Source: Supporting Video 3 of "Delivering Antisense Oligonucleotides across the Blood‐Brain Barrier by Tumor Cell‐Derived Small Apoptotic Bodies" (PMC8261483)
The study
The authors load an antisense oligonucleotide (ASO) against TNF-α into small apoptotic bodies made from B16F10 mouse melanoma cells, inject these vesicles (sCABs) into the tail vein of mice, and test them as possible carriers for drug delivery to the brain.

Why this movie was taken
It is part of the live imaging of the vesicles in the brain. An anaesthetised C57BL/6J mouse is filmed through a thinned skull by two-photon microscopy. Intravenous 10 kD dextran shows the blood vessels (presumably green); the ASO inside the vesicles carries Cy5 (presumably red). The dose was 2.7 × 10^9 vesicles with 3.5 µg ASO. Single panel; the white arrow is the authors' mark for a site of interest. Imaging began 10 or 30 min after injection (probably 30 min here) and ran for 20 min; the scan interval is given as 220 ms in one place and 120 ms in another. No clock or scale bar is visible in the frames seen.

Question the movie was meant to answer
Where is the red signal relative to the vessels, and does its distribution or intensity change over time?

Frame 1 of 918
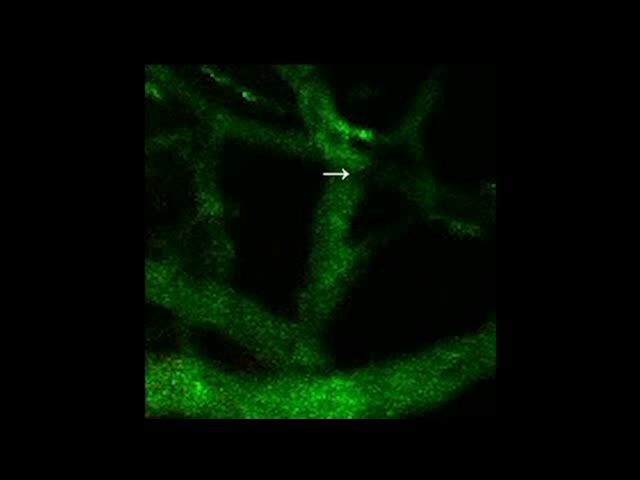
This is the living vascular network at the surface of the mouse brain, where large vessels, probably pial venules, join narrower branches. Endothelial cells line these vessels. In brain vessels generally, tight junctions and scarce transcytosis, supported by pericytes and astrocyte endfeet, keep most large molecules in the blood. The experiment asks whether apoptotic bodies from melanoma cells can carry their Cy5-tagged antisense cargo to this wall and past it. A vesicle riding free in plasma should sweep through in a fraction of a second, whereas one bound to endothelium, or taken up by it or by a circulating leukocyte that then adheres, should stay put.

At this moment the vessels are filled with dextran and the barrier looks largely intact: the tracer fills the lumens, while the tissue between them, holding unlabelled neurons and glia, stays dark. That matters because 10 kD dextran is small enough to reveal a substantial leak. The cargo is barely detectable, with only sparse Cy5-like specks in the largest vessel and the gap beside it, too weak to separate from noise or autofluorescence. No distinct Cy5 deposit marks the arrowed branch point, so there is no clear evidence yet of vesicles arrested on the wall or cargo in the tissue.

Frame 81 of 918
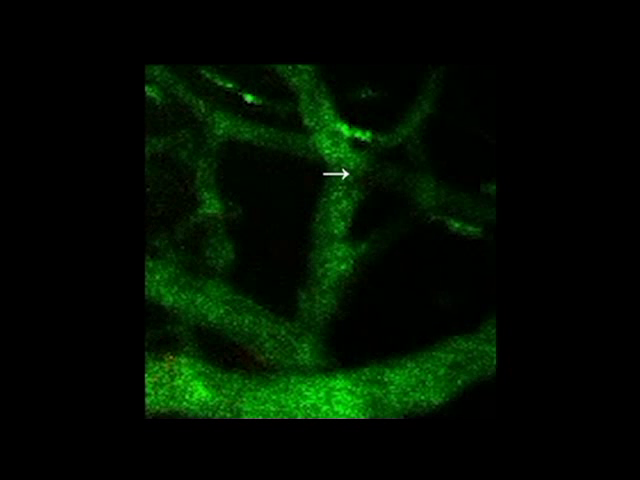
The arrowed branch point has still received no recognisable cargo, and the barrier shows no obvious leak, but the dextran picture is not quite static. Dextran fills the lumens a little more brightly, and the tissue beside the left-hand narrow vessel and the tissue enclosed by the vessels have begun to brighten slightly as well. So small a change could be tracer seeping out, a slow focus shift or a change in detection, and this interval cannot separate them.

The faint Cy5-channel signal in the narrow gap between the two large vessels keeps reappearing in the same place, so random detector noise is unlikely. Whatever emits it is stationary, unlike a vesicle carried in plasma. It could be Cy5 cargo held in the vessel wall or perivascular space before filming began, perhaps inside a perivascular macrophage, but tissue autofluorescence would also persist. It barely grows and does not spread, so these frames show no active crossing. The scattered signal at one end of the largest vessel also recurs, without resolving into discrete vesicles that can be followed.

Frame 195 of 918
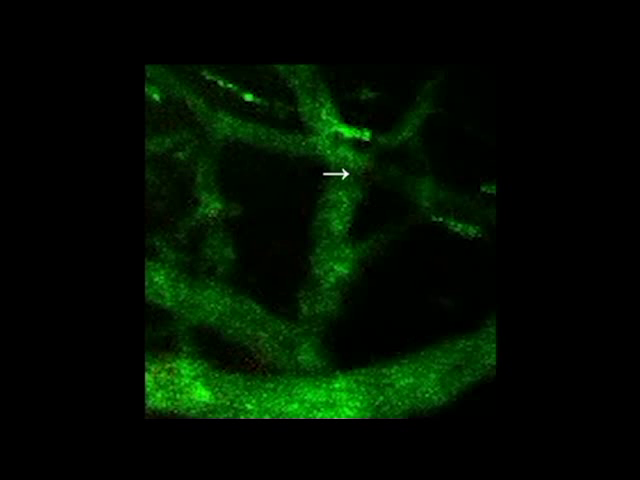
The vessel wall at the arrow may now be gathering a trace of cargo. A faint Cy5-channel signal recurs in the notch just beyond the arrow tip, where the narrower branch meets the larger vessel. It flashes brightest in one scan around frame 138, but averaged over many scans it has roughly doubled since the start, so the brief peak and the weak signal now sit on a slow rise. Its return to the same spot fits material held at the endothelium or just outside it better than vesicles passing in plasma. A few vesicles caught at the branch could produce this, but so could an autofluorescent body slowly entering focus, since the neighbouring capillary also changes outline slightly. The signal is too diffuse to place inside or outside the endothelium.

The deposit between the two large vessels stays in place without clear growth. Dextran still outlines the lumens, yet the tissue between them is about half as bright again as at the start, though still dim. Slow tracer entry or focus drift could both do this, so the barrier can no longer be called fully tight.

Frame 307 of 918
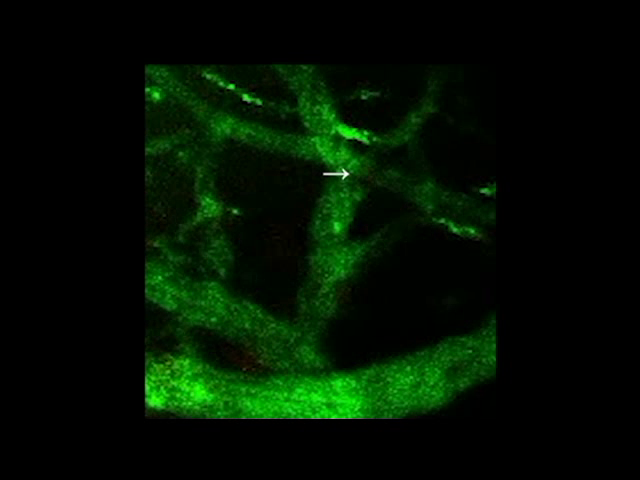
The vessel wall beside the arrow is gradually gaining Cy5-channel signal. Single scans flicker, but the notch is brighter on average than in the previous interval, and it keeps its place. This strengthens the case for a stationary source that is either collecting cargo or coming into focus; autofluorescence remains possible. The deposit between the two large vessels stays put and is only slightly stronger. A very dim Cy5-channel haze begins to show in the enclosed tissue left of the central vessel, too weak to count as cargo crossing the wall.

The dextran channel changes more. A small spot beside the left-hand narrow vessel sharpens. It lies at the end of a faint process that extends from a bright body on that vessel, and the body is also brightening. A perivascular or pial macrophage taking up dextran would look like this, though a capillary junction coming into focus is possible, since the branch right of the arrow also becomes clearer. Dextran in the enclosed tissue has meanwhile doubled from a very low start on the display scale, evenly and without a plume, so slow tracer entry into tissue competes with focus drift.

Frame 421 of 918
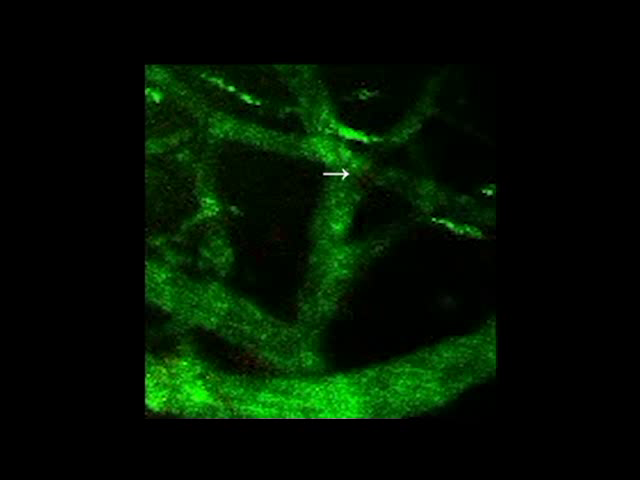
The vessel wall beside the arrow continues to gain Cy5-channel signal. The notch flickers from scan to scan, clear around frame 364 and modest now, but its average is about half as high again as in the previous interval. Repeated return to one place favours something held at or just outside the endothelium. The other Cy5 sites do not follow it: the deposit between the large vessels and the tissue haze hold their average level, so a general increase in sensitivity does not explain the notch. Local capture of cargo fits, but an autofluorescent body moving into focus there would look the same.

In the enclosed tissue left of the central vessel, isolated Cy5-channel specks appear around frame 383 and again now at a different spot. Without a track leading from the wall, they do not show cargo crossing.

The dextran spot beside the left-hand narrow vessel dims, but the body it adjoins, and the process on its other side, grow brighter. Uptake of tracer by a macrophage-like cell remains a good reading. Dextran in the surrounding tissue keeps creeping up, so slow local entry of tracer is not excluded.

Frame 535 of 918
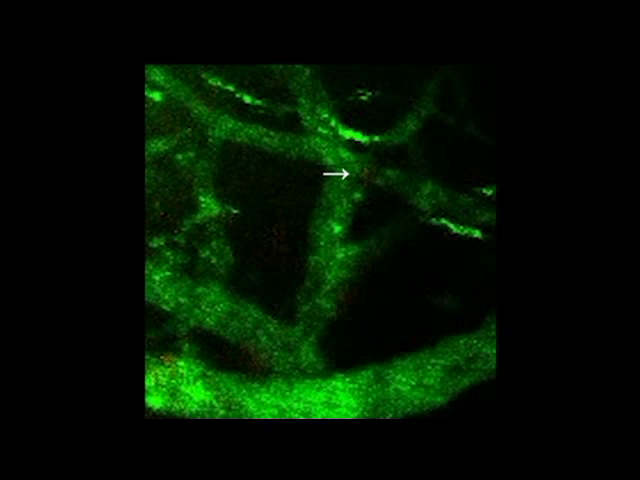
The enclosed tissue left of the central vessel now gives a dim Cy5-channel haze that returns to roughly the same area through most of this interval and is stronger than before. The specks I treated as isolated at frame 421 were probably part of it. A stationary source, perhaps out-of-focus cargo or tissue autofluorescence, seems likelier than chance noise, but no trail links it to the wall, so it does not show crossing.

A second faint patch appears along the lower right edge of the central vessel from about frame 497 and is still present. Vesicles held at the endothelium could produce it, as could a small focus shift.

The notch beside the arrow gains again, while the gap between the large vessels rises only slightly. The macrophage-like body on the left-hand narrow vessel brightens and its process sharpens again. Dextran also builds up in the tissue, most toward the upper-left vessels, and the central vessel itself is brighter. This gradual filling could be slow extravasation, or tracer from more superficial tissue entering the focal plane.

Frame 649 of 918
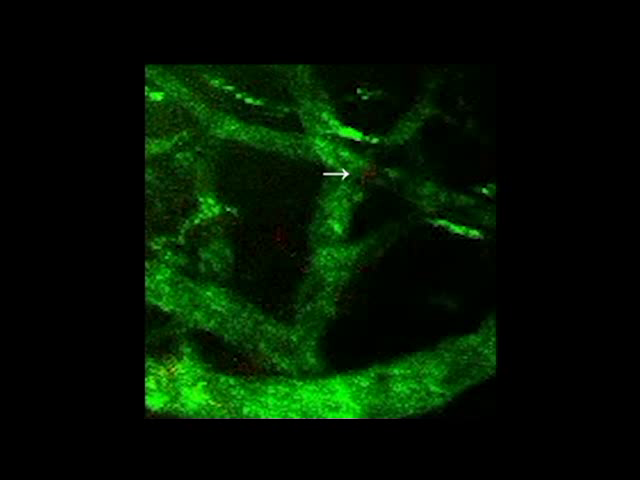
The vessel wall beside the arrow now shows its Cy5-channel source more consistently, as a small, distinct patch. Its average is about a third above the previous interval, on top of earlier gains, with a bright spell near frame 607 and a dip near 619. Holding position while plasma flows past fits cargo bound to, or taken up by, the endothelium, or held just outside it. The slow rise suggests accumulation, though an autofluorescent body drifting into focus is not excluded.

In the enclosed tissue left of the central vessel, the diffuse haze gives way in this frame to one compact speck. It appears within the earlier hazy area, without visible travel from the wall, so it does not show cargo crossing into the parenchyma. The patch along the central vessel's lower right edge breaks into specks but is no weaker overall. The deposit between the large vessels stays without clear growth.

Dextran keeps rising in the tissue around the left-hand vessels and, more weakly, in the enclosed tissue. The macrophage-like body there now has well-defined processes. A slow local leak of this small tracer is a real possibility alongside focus drift.

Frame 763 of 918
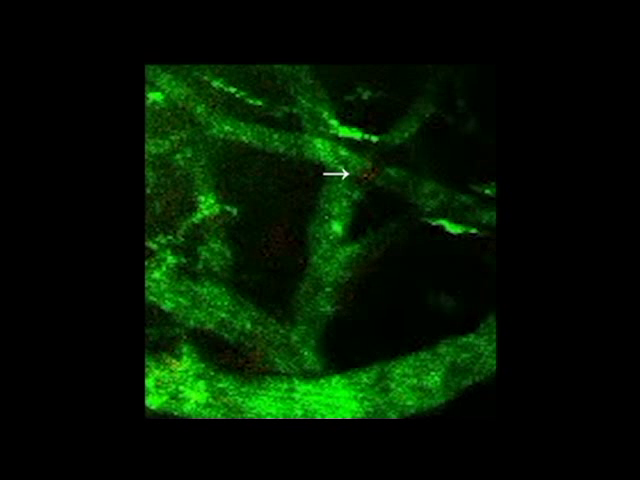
The vessel wall beside the arrow now holds its Cy5-channel source through the whole interval. The notch patch dims around frames 706 and 744 but returns to the same place each time, and is clear again now. This strengthens the case for a fixed source, probably vesicles or released cargo held at or just outside the endothelium. Its average is only modestly higher than before, so the slow gain continues without a jump, and autofluorescence is not excluded.

In the enclosed tissue left of the central vessel, the compact speck of frame 649 has blurred back into a broad haze over the same area, so it was not a newly arrived particle. The haze is stronger than before, but mostly set apart from the central vessel instead of being strongest at its wall, which gives no support to cargo spreading out from there. The scattered signal along that vessel's lower right edge persists, and the deposit between the large vessels is slightly brighter.

Dextran continues to rise in the tissue around the left-hand vessels, blurring their outlines. The central vessel no longer brightens with it. That pattern fits slow tracer entry, or tracer from more superficial tissue moving into the focal plane.

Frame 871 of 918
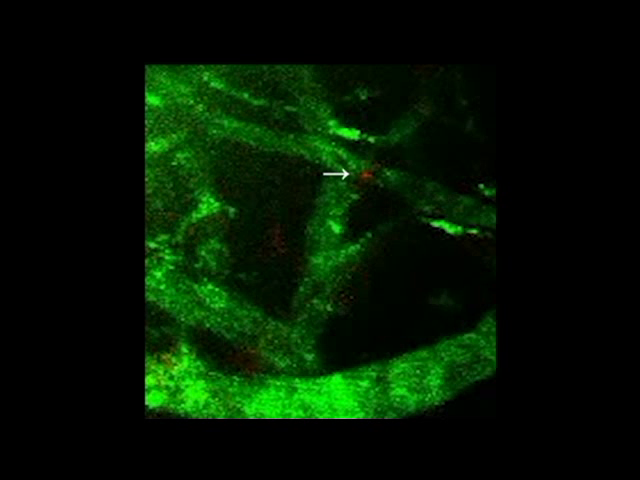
The vessel wall beside the arrow now shows its most distinct Cy5-channel source so far. The notch patch is present in every scan, dips only slightly at frame 817, strengthens by 835 and condenses into a small, brighter spot now, without moving along the vessel. Its average is about 40% above the previous interval. This best fits vesicles or released cargo clustered at or just outside the endothelium, perhaps inside a cell there, but the resolution cannot tell bound from internalised.

New uptake is not the only explanation. The deposit between the large vessels, the haze in the enclosed tissue and the patch on the central vessel's lower right edge all gain by similar proportions, while the central vessel dims and the outlines of the upper vessels blur. Parallel change at separate sites suggests the focal plane shifted, although cargo reaching several sites together would also produce it. The largest vessel stays bright, which argues against general dextran clearance.

The tissue haze tightens at times, with no trail from the wall, so crossing is still not shown. Dextran in the tissue around the left-hand vessels keeps rising, so slow local leak remains open.

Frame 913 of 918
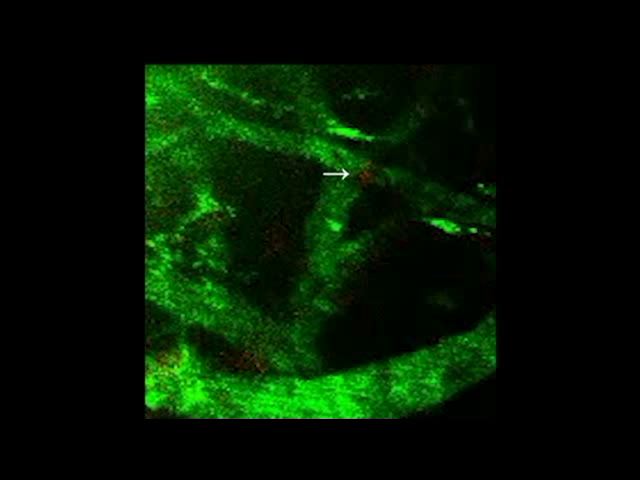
The vessel wall beside the arrow keeps its Cy5-channel source to the end of the recording, now in every scan. The notch patch is compact and brightest around frames 885 to 892, then looser and dimmer, close to its level at frame 871 and in the same place. The average still exceeds the previous interval, but the last scans look like a plateau.

Compared with the start, the site has risen more than tenfold on the display scale, which exaggerates weak signals, while the central vessel's dextran is only about a third brighter. A change in overall sensitivity therefore cannot explain it. Gradual capture of vesicles or released cargo at or just outside the endothelium fits best; an autofluorescent body entering focus remains an alternative.

The deposit between the large vessels and the haze in the enclosed tissue hold their raised levels, with no path from lumen to tissue, so crossing is not captured. Dextran now veils the tissue around the left-hand vessels, and reaches more weakly into the enclosed tissue, at about five times its starting level. The vessels there have also lost their sharp outlines. Slow local leak, seepage from dura above, or focus drift could each contribute, so the barrier cannot be called intact.

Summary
Brain endothelium lines these surface vessels and keeps most large molecules in blood; the test is whether apoptotic bodies can deliver antisense cargo to or across it. The 918 frames hold only about 153 distinct images, each repeated about six times, so if they span 20 min a new image comes every 8 s. A vesicle carried in plasma could not be followed.

At frame 1, dextran fills the lumens and the arrowed branch has no distinct Cy5 source, though a faint signal lies between the two large vessels. The branch notch then brightens slowly through the whole recording: a trace by frame 195 (about 4 min), recognisable by 535 (12 min), clear at 763 (17 min), brightest around 885–892 (19 min), then level. It stays in one place, as expected of cargo held at or beside the endothelium. The gap, a haze in the tissue left of the central vessel and a patch on that vessel's edge also gain, mostly after frame 650.

Dextran in the tissue rises just as steadily, to about five times its start in the enclosed tissue, while the largest vessel brightens by about a third. Outlines soften at upper left and the central vessel dims late, so focus drifts too.

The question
The movie answers partly. Cy5 signal beyond what accompanies dextran lies at vessel edges or outside the lumens: in the notch, between the large vessels and in tissue left of the central vessel. One end of the largest vessel also has some. Elsewhere in that vessel the Cy5-channel signal simply follows dextran, so circulating cargo is not shown.

It does change. The notch rises more than tenfold and the gap a little over twofold on a display scale that exaggerates weak signals. The scan-to-scan flicker is unrelated between sites, so it looks like noise rather than focus jumps; the slow trend is what matters. Retained cargo, probably accumulating, fits. The authors' Video 1 has bright dextran with almost no Cy5-channel signal, but its treatment is not stated here, so it cannot serve as a sure control. No frame shows cargo crossing the wall, and one plane cannot exclude focus drift, autofluorescence or free Cy5-ASO.

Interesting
1. The clearest Cy5 gain sits at a vessel branch. Disturbed flow or local adhesion molecules could favour vesicle capture there; vessel type may matter too, since transferrin-receptor-targeted liposomes bind venules and capillaries but not arterioles in mouse cortex [PMC8257611]. Confidence is low, from one site. Mapping deposits across many branches and straight segments, with measured flow and labelled endothelium, would test it.

2. A branched body on the left-hand narrow vessel, faint from the first frame, doubles its dextran signal and shows sharp processes by 649. It is probably a perivascular or pial macrophage taking up tracer, though a capillary junction coming into focus is possible. Confidence is moderate. A macrophage reporter or CD206 staining, with z-stacks, would separate these; Cy5 inside such cells would suggest that they intercept cargo.

3. Dextran entry into tissue may accompany the Cy5 gain. A slow leak would matter because Cy5 could enter without active transport. In other thinned-skull mice, unstressed controls gained only about 1.2-fold extravascular 40 kD dextran in 30 min [PMC6117335], although 10 kD tracer is smaller. Dural vessels are naturally leaky [PMC5595162], so dextran lying above the brain could also drift into the plane. In the authors' Video 2, vessel and tissue dextran both fall, so a rise is not general to this setup. Confidence is low to moderate. Repeated z-stacks with 10 and 70 kD dextrans, with and without vesicles, would distinguish leak, dura and drift.

